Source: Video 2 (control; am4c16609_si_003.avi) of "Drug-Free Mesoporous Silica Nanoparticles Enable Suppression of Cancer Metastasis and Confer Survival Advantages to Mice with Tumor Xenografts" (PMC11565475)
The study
The authors make 25 nm mesoporous silica nanoparticles carrying no drug, coated with PEG and a quaternary amine silane (MSN-PEG/TA 25), and test what they do to tumours in mice and to the behaviour of cultured cancer and endothelial cells.

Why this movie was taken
It is the control (no nanoparticles) for single-cell tracking; a companion movie shows cells given 200 µg/mL of the particles for 24 h before filming. The cells are 4T1 mouse mammary cancer cells, seeded sparsely in a 35 mm dish in RPMI medium and filmed in an incubator with a HoloMonitor M4 phase holographic microscope (x20). There is no fluorescent label: the image is a tilted 3D surface view, with colour giving the height scale from about -0.1 µm (black/dark red) to 12 µm (white). Single panel; field 567 x 567 µm; scale bar 100 µm, but the view is in perspective. One frame every 15 min; the printed clock runs for about 23.75 h.

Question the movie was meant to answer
How do individual untreated 4T1 cells move and behave over about a day, as a baseline for comparison with nanoparticle-treated cells?

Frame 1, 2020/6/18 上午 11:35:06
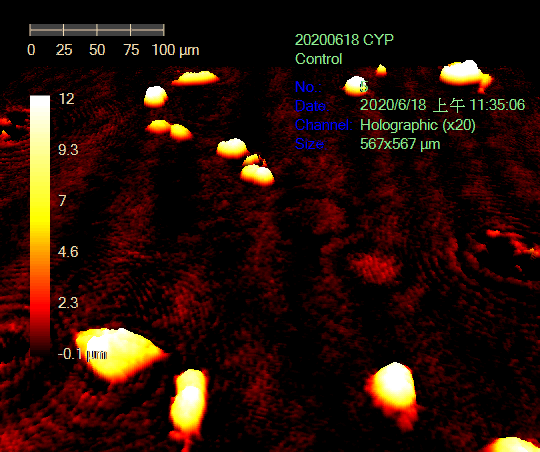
These are 4T1 mouse mammary carcinoma cells, an aggressive epithelial tumour line, settled on a dish so sparsely that most can crawl without being held in a sheet. In such cells, actin polymerisation pushes out a thin lamellipodium, integrin adhesions grip the substrate, and myosin II pulls the cell body and rear forward. Loss of adhesion or high contractility makes a cell round up, as does entry into mitosis. The movie follows how untreated cells move, change shape and perhaps divide over a day, the baseline for judging nanoparticle effects. Contrast comes from the phase delay of light through each cell, so apparent height reflects both thickness and the density of its contents.

About a dozen cells or small groups are attached, and their shapes already differ. Several are compact domes near the 12 µm top of the scale, while one near body, either a spread cell or a few cells pressed together, is broad and drawn to a point. Perspective makes it look larger than the distant ones. An elongated neighbour and another nearby cell have low, ragged margins, probably lamellae or trailing tails. Such asymmetry suggests polarity, but one frame cannot show direction or speed. A few cells sit in touching pairs, which could be recent sisters or chance neighbours. The faint patches on open substrate are too low and diffuse to count confidently as cells.

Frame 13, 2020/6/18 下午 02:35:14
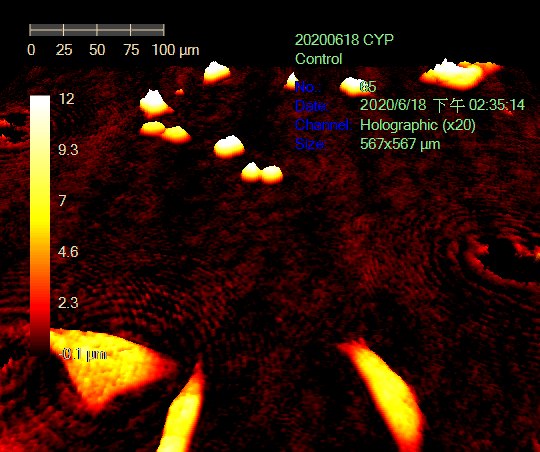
The three nearest bodies are spreading, converting height into contact area, while most of the distant cells stay compact. The pointed one loses its tall centre within about an hour, then keeps drawing out into a thin triangle. Its neighbour tapers toward it, and the third turns from a dome into a spindle. Falling height with growing footprint fits redistribution of existing cell volume, probably by actin-driven protrusion held by new adhesions, perhaps still settling after seeding. They have changed shape more than they have travelled.

One far elongated body does the reverse. It shortens into a tall mound at 12:05, shows two similar domes at 12:20 and then fuses into one mound again. It had two humps from the start, so it is probably two cells retracting and pressing together, although a division is possible. A nearby dome becomes three lobes at 12:05 and closes up again, with the same ambiguity. The closest distant pair was already two-lobed and merely separates into distinct domes. The pair next to it alternates between one outline and two lobes, already two at 12:05, so it is probably two cells in close contact. A small body moves steadily away from these pairs, either a motile cell or a loosely attached fragment.

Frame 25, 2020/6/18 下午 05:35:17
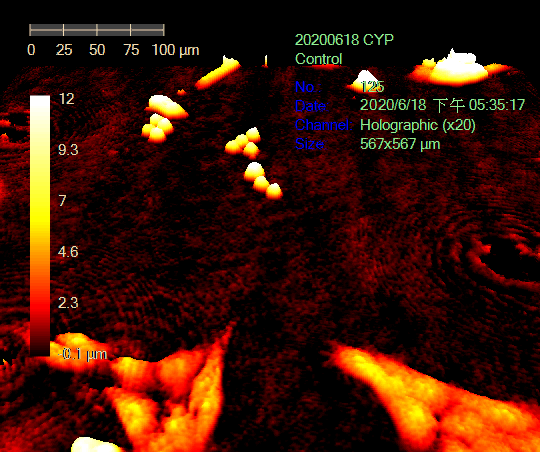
Several distant compact cells now appear to divide, almost in step. Three neighbouring pairs change within the last hour. One pair, two domes at 04:50, is a cluster of four small domes at 05:05. In the second, one member has split by 04:50, making three, and there are four by 05:35. In the third, one member becomes ragged at 05:20 and is two smaller domes at 05:35, each with about half the outline area of its still undivided partner. That halving and that order fit mitotic rounding followed by cytokinesis, and near-synchronous division suggests the pairs were sisters. The second pair had shown two lobes at 01:50 and clearly from 03:05, so each member need have divided only once. Fragmentation is less likely, since the daughters are smooth and similar.

The nearest cells make contacts. The triangular body meets its tapering neighbour by 03:35; the bridge thickens, then the group tears apart at 05:05. Gaps and lobes opening inside show that the triangle was several cells. Opposite, the spindle joins a cell spreading in from the near edge, forming a low, continuous patch. The contacts are probably adhesive, but are pulled by contractility.

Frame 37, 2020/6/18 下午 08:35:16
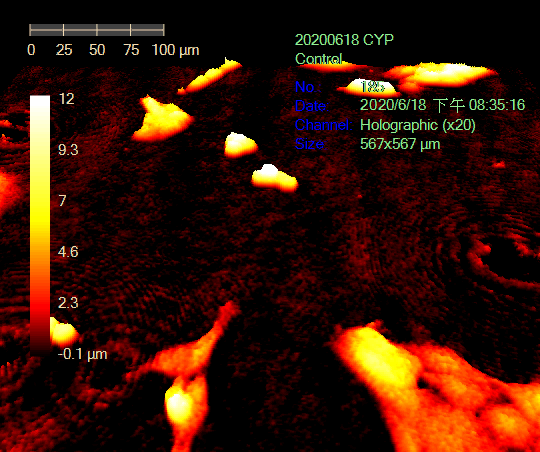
Cells at the tip of the opposite patch now probably divide, while the distant daughters settle together. Two neighbouring cells there are smooth domes about 11 µm tall at 06:50, and four smaller tall domes stand in their place at 07:05, with a ragged lower one beside them. That order and pace fit two mitoses, in which a contractile cortex and internal pressure make the cell round [PMC7423972]; existing neighbours rounding up together is less likely but possible. The domes fuse into a ridge that is still tall at 07:50 and is lower, though not yet flat, by 08:35, so re-spreading takes well over an hour.

The near triangular group has broken up. Its outer cell let go and became a dome, while another pushed out a forked tip at 06:05 that its thicker body followed, suggesting directed protrusion. Around 07:05 chain cells bunch up, one joined to its neighbours by a thin strand, and between 07:50 and 08:35 others round up and start to flatten. No pair of daughters can be traced there, so retraction is as likely as mitosis.

In the distant clusters, the separate domes press together from 06:05. One cluster then spreads with its neighbour into a low, angular island, probably through re-adhesion at cadherin junctions. The other two stay compact; in one, the last undivided dome gives way to smaller lobes at 06:20, so it too has probably divided. A tall far-edge mass finally flattens by 08:05, probably renewed spreading.

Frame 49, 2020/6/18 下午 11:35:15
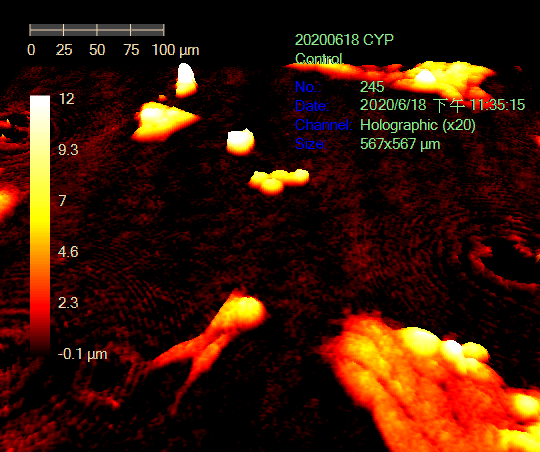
The cells keep exchanging neighbours, now with clearer directed movement. In the near chain, two lower cells lie flat side by side by 09:05, pull away on thin strands and round into a two-lobed mound by 10:05, then re-spread and rejoin by 10:35. By 10:50 the two have parted: one stays with the chain while the other draws off toward the near edge on a thinning strand. Sparse 4T1 cells are known to leave and return on thin, E-cadherin-anchored tethers [PMC5862898], which these strands resemble. A cell from one side meets the chain's rear around 10:20. Over the next hour the chain shortens behind a thick front cell, with that cell and the remaining lower one trailing as two thin bodies, as expected when protrusion leads and myosin-driven retraction follows.

The opposite patch closes its gaps and flattens, probably by spreading and junction formation. From 11:05 cells on its outer margin round up. One smooth dome at 11:20 gives way to smaller ones at 11:35, so at least one is probably dividing; the others may be mitotic or simply retracting.

Far away, one cluster again resolves into four domes, which suggests the same four cells seen earlier rather than new daughters. Another elongated "cell" separates into three domes, then gathers into one tall mound, so it was probably several cells.

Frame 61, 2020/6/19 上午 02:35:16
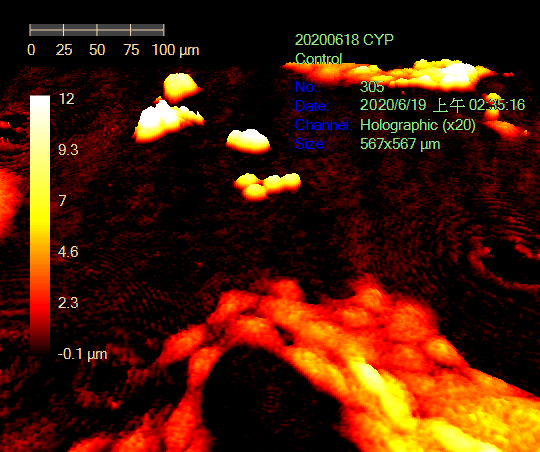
The near chain now merges with the opposite patch, helped by divisions on both sides of the gap. The chain's leading cell is a single smooth dome at 12:05 and two similar domes at 12:35. One then flattens into a bridge by 01:05 while the other touches the patch, and both are low by 01:35. On the patch's facing edge, a cell that was low and elongated at 12:05 is one tall round dome at 12:20, two separate domes at 12:35 and flat by 01:05. Rounding, splitting and re-spreading in that order fit mitosis better than retraction, which need not produce a matched pair. A trailing piece of the chain meanwhile detaches as a separate spindle.

The bridge thins to a strand by 01:50, is barely continuous at 02:20 and re-forms broader by 02:35, arching around bare substrate. Protrusion and new cell–cell adhesion probably outpace contractile tearing. The patch's outer domes flatten back into it. A large dome stands in a gap inside the patch at 01:20 and is replaced by several raised bodies at 01:35, perhaps another division.

Far away, the four-dome cluster barely changes, one mound grows taller and lobed, and small bodies separate from the far-edge group.

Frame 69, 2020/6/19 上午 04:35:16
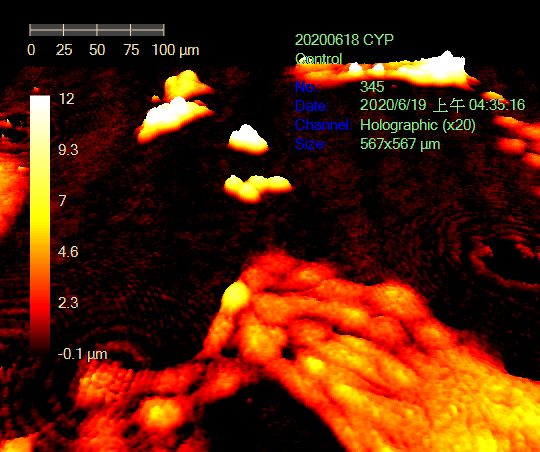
The joined near cells now behave as a loose, advancing sheet whose members divide without leaving it. A hole opens where the arch meets the patch by 02:50, as a patch cell beside it thickens. That cell is two tall, bright-topped domes at 03:05 and two low elongated cells at 03:20, and the hole closes by 03:35. Mitotic rounding, cytokinesis and re-spreading within about half an hour would explain this, and rounding probably pulled on the neighbours as the hole opened. A second cell is one dome at 03:50, two separate domes at 04:05 and low again by 04:20, the same sequence. Near the inner edge, a thickened cell at 04:05 is followed by two raised bodies at 04:20, possibly a third.

Meanwhile an outer cell extends a forked, then hooked tip onto bare substrate. It is drawn back among its neighbours by 03:50, and the whole margin then sits farther out, probably because lamellipodial advance outpaces retraction while junctions hold the cells together. More cells arrive from the near edge, thickening the arm and narrowing the bare bay.

Another cell, at the outer bend, rises to a smooth dome within the last 15 minutes. Mitotic rounding or retraction could explain this; no daughters are visible yet. The distant four-dome cluster stays compact, so spreading remains very uneven between groups.

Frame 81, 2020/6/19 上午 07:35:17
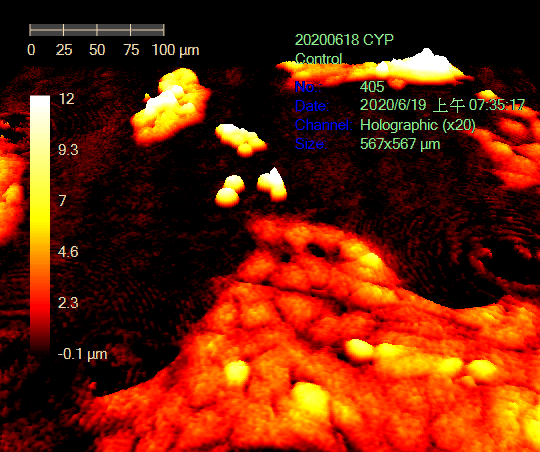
The advancing sheet is now adding cells by a run of divisions. The dome at the outer bend is two similar domes by 04:50, when two larger domes also stand beside it, and by 05:05 each of these has become a pair. Six small domes then surround fresh openings, and all are low by 05:35. Three neighbours each going from one to two fits near-synchronous mitosis, with the rounding cells probably straining junctions to open the gaps, which close as the daughters re-spread. In the arm near the edge, another single dome at 04:50 is two at 05:05. Margin cells do the same, one between 05:35 and 05:50 and one between 06:05 and 06:20.

Deeper in the sheet, a flat cell is one large dome at 06:35 and two separate domes at 06:50; one has re-spread by 07:20. A second splits between 07:05 and 07:20, and a third between 07:20 and 07:35.

The sheet meanwhile fills the bare bay and pushes its front toward the distant clusters, its members packing into a cobblestone layer. Protrusion and spreading probably do most of this, with division supplying cells.

Far away, the four-dome cluster splits into two pairs by 07:05, so its contacts are breakable, while the far group spreads into one lobed island.

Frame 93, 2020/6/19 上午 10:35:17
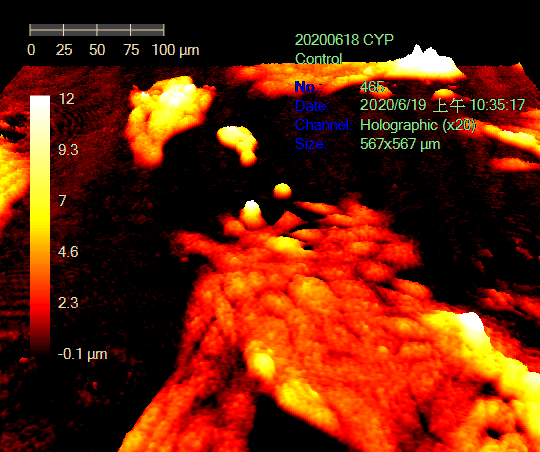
The sheet now moves collectively, its front reaching the distant clusters while its rear thins and tears. From 09:05 the front touches the dome clusters. By 10:35 only two domes stand out there; the others have probably spread into the margin. Behind, the flank draws inward, cells on that side lie elongated along the advance, and a gap opens at the rear by 09:35 and widens, edged by thick cells. Forward traction carried through junctions probably stretches the sheet until contacts fail. Along the opposite margin, cells pile into a tall ridge from 09:05, perhaps through contraction or crowding.

Proliferation probably contributes. One flat cell is a large dome at 08:05 and two touching domes at 08:35; a front cell repeats this between 09:05 and 09:35. In one distant pair, two domes become three, then four smaller ones by 08:35, consistent with both dividing.

By 10:35 leading cells separate around slits, so their contacts remain loose. The far group extends a lobe toward the sheet.

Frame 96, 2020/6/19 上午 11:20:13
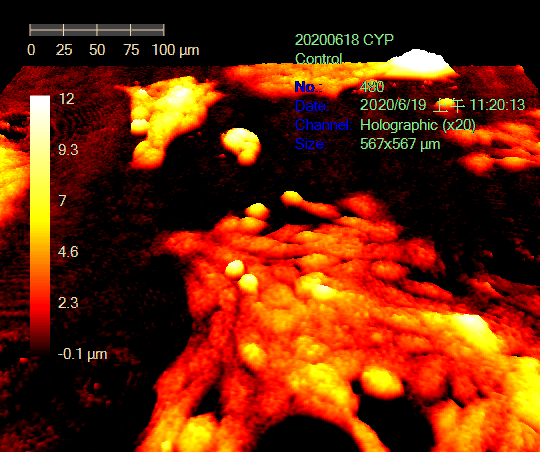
The sheet keeps dividing while tension pulls its rear apart. One interior cell, slightly raised at 10:35, is a large smooth dome at 10:50, two domes at 11:05, and lower by 11:20. A second cell near the front is one dome at 11:05 and two similar, smaller ones at 11:20. Both sequences fit mitotic rounding, cytokinesis and the start of re-spreading.

At the rear, a second hole opens by 10:50 and widens, leaving a strand that narrows by 11:20, while a slit opens among the elongated flank cells. Contractility and forward traction probably exceed junction strength there. The tall ridge partly flattens, so its piling up is at least partly reversible. At the front, one outlying dome joins a sheet cell through a thin process and the other lowers. Part of the far group's edge rounds into small domes by 11:20, probably by retraction.

Over the day, these untreated cells remain motile, probably proliferative, and repeatedly make and break contacts.

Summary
4T1 cells move by pushing out actin-driven protrusions, gripping the substrate, and contracting with myosin. Cell–cell junctions link them, but reversibly: 4T1 cells are known for dynamic, unstable junctions (PMC11391819) and for moving in loose clusters joined by E-cadherin-anchored tethers (PMC5862898). None of these molecules is labelled here. At 11:35 on 18 June the cells are sparse, many of them compact. By 14:35 the nearest flatten and taper, and by 17:35 they form contacts that later tear and re-form. Three distant pairs divide between about 16:50 and 18:20, and two cells of a near group probably at 19:05.

By 02:35 on 19 June the two near groups have joined in an arch around bare substrate, after divisions on both sides of the gap at 00:20–00:35. By 07:35 this bay is mostly filled by a cobblestone sheet, fed by protrusion, cells entering from the near edge and repeated division. From 09:05 the front reaches the distant clusters while the rear stretches and opens holes, probably because traction exceeds junction strength. Several distant groups stay compact much longer, and some spread late.

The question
Partly answered. Untreated 4T1 cells are motile and change shape constantly. They spread, extend and withdraw tips, part on thin strands and rejoin (21:35–22:35). Much of their net displacement is collective: the sheet's front crosses a large part of the field between 02:35 and 11:20, while compact distant cells shift little.

They also proliferate. From 00:20 onward about twenty cells go from one smooth dome to two similar ones, usually between successive frames, and many pairs are low within the next half hour or so. Without a chromosome marker this is inferred from shape. One distant cluster formed by division at about 17:20–18:20, and at least two of its cells divide again at 08:05–08:35, giving a cycle of roughly 14–15 h.

The movie does not give a clear single-cell baseline. Cells touch early, so most identities are lost at 15-minute intervals, and cells enter from outside the field. The tilted perspective distorts distance, and no tracks are drawn, so speed and persistence cannot be read directly. One control field also cannot show a nanoparticle effect.

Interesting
1. Spreading differs strongly within one dish: sheet cells lie low while distant clusters stay tall for many hours (02:35, 07:35). The compact cells are not dormant, since they divide. Clones could differ in adhesion or contractility, or the substrate could vary. I am confident of the difference, not its cause. Uniformly coated dishes, clone labels, and focal-adhesion and phospho-myosin imaging would separate these.

2. The sheet advances in front while its flank elongates and its rear tears (09:05–11:20). This suggests junctions transmit traction until some fail, though independent rear retraction is possible. Mitotic rounding may also open gaps: those around dividing cells at 05:05 had closed by 05:35, whereas the rear hole persists and widens. Moderately confident. Traction-force microscopy, laser cuts, and E-cadherin or myosin inhibition would test it.

3. Neighbours tend to divide together: the distant pairs near 17:05, and three cells at the sheet's bend between 04:35 and 05:05. Sisters sharing cell-cycle phase would explain this; a local cue that times mitotic entry is an alternative, and chance clustering is not excluded. Moderately confident of the pattern in the pairs, less at the bend, where ancestry is unknown. A histone label with a cell-cycle reporter, frames every 2–3 minutes and lineage tracking would decide.

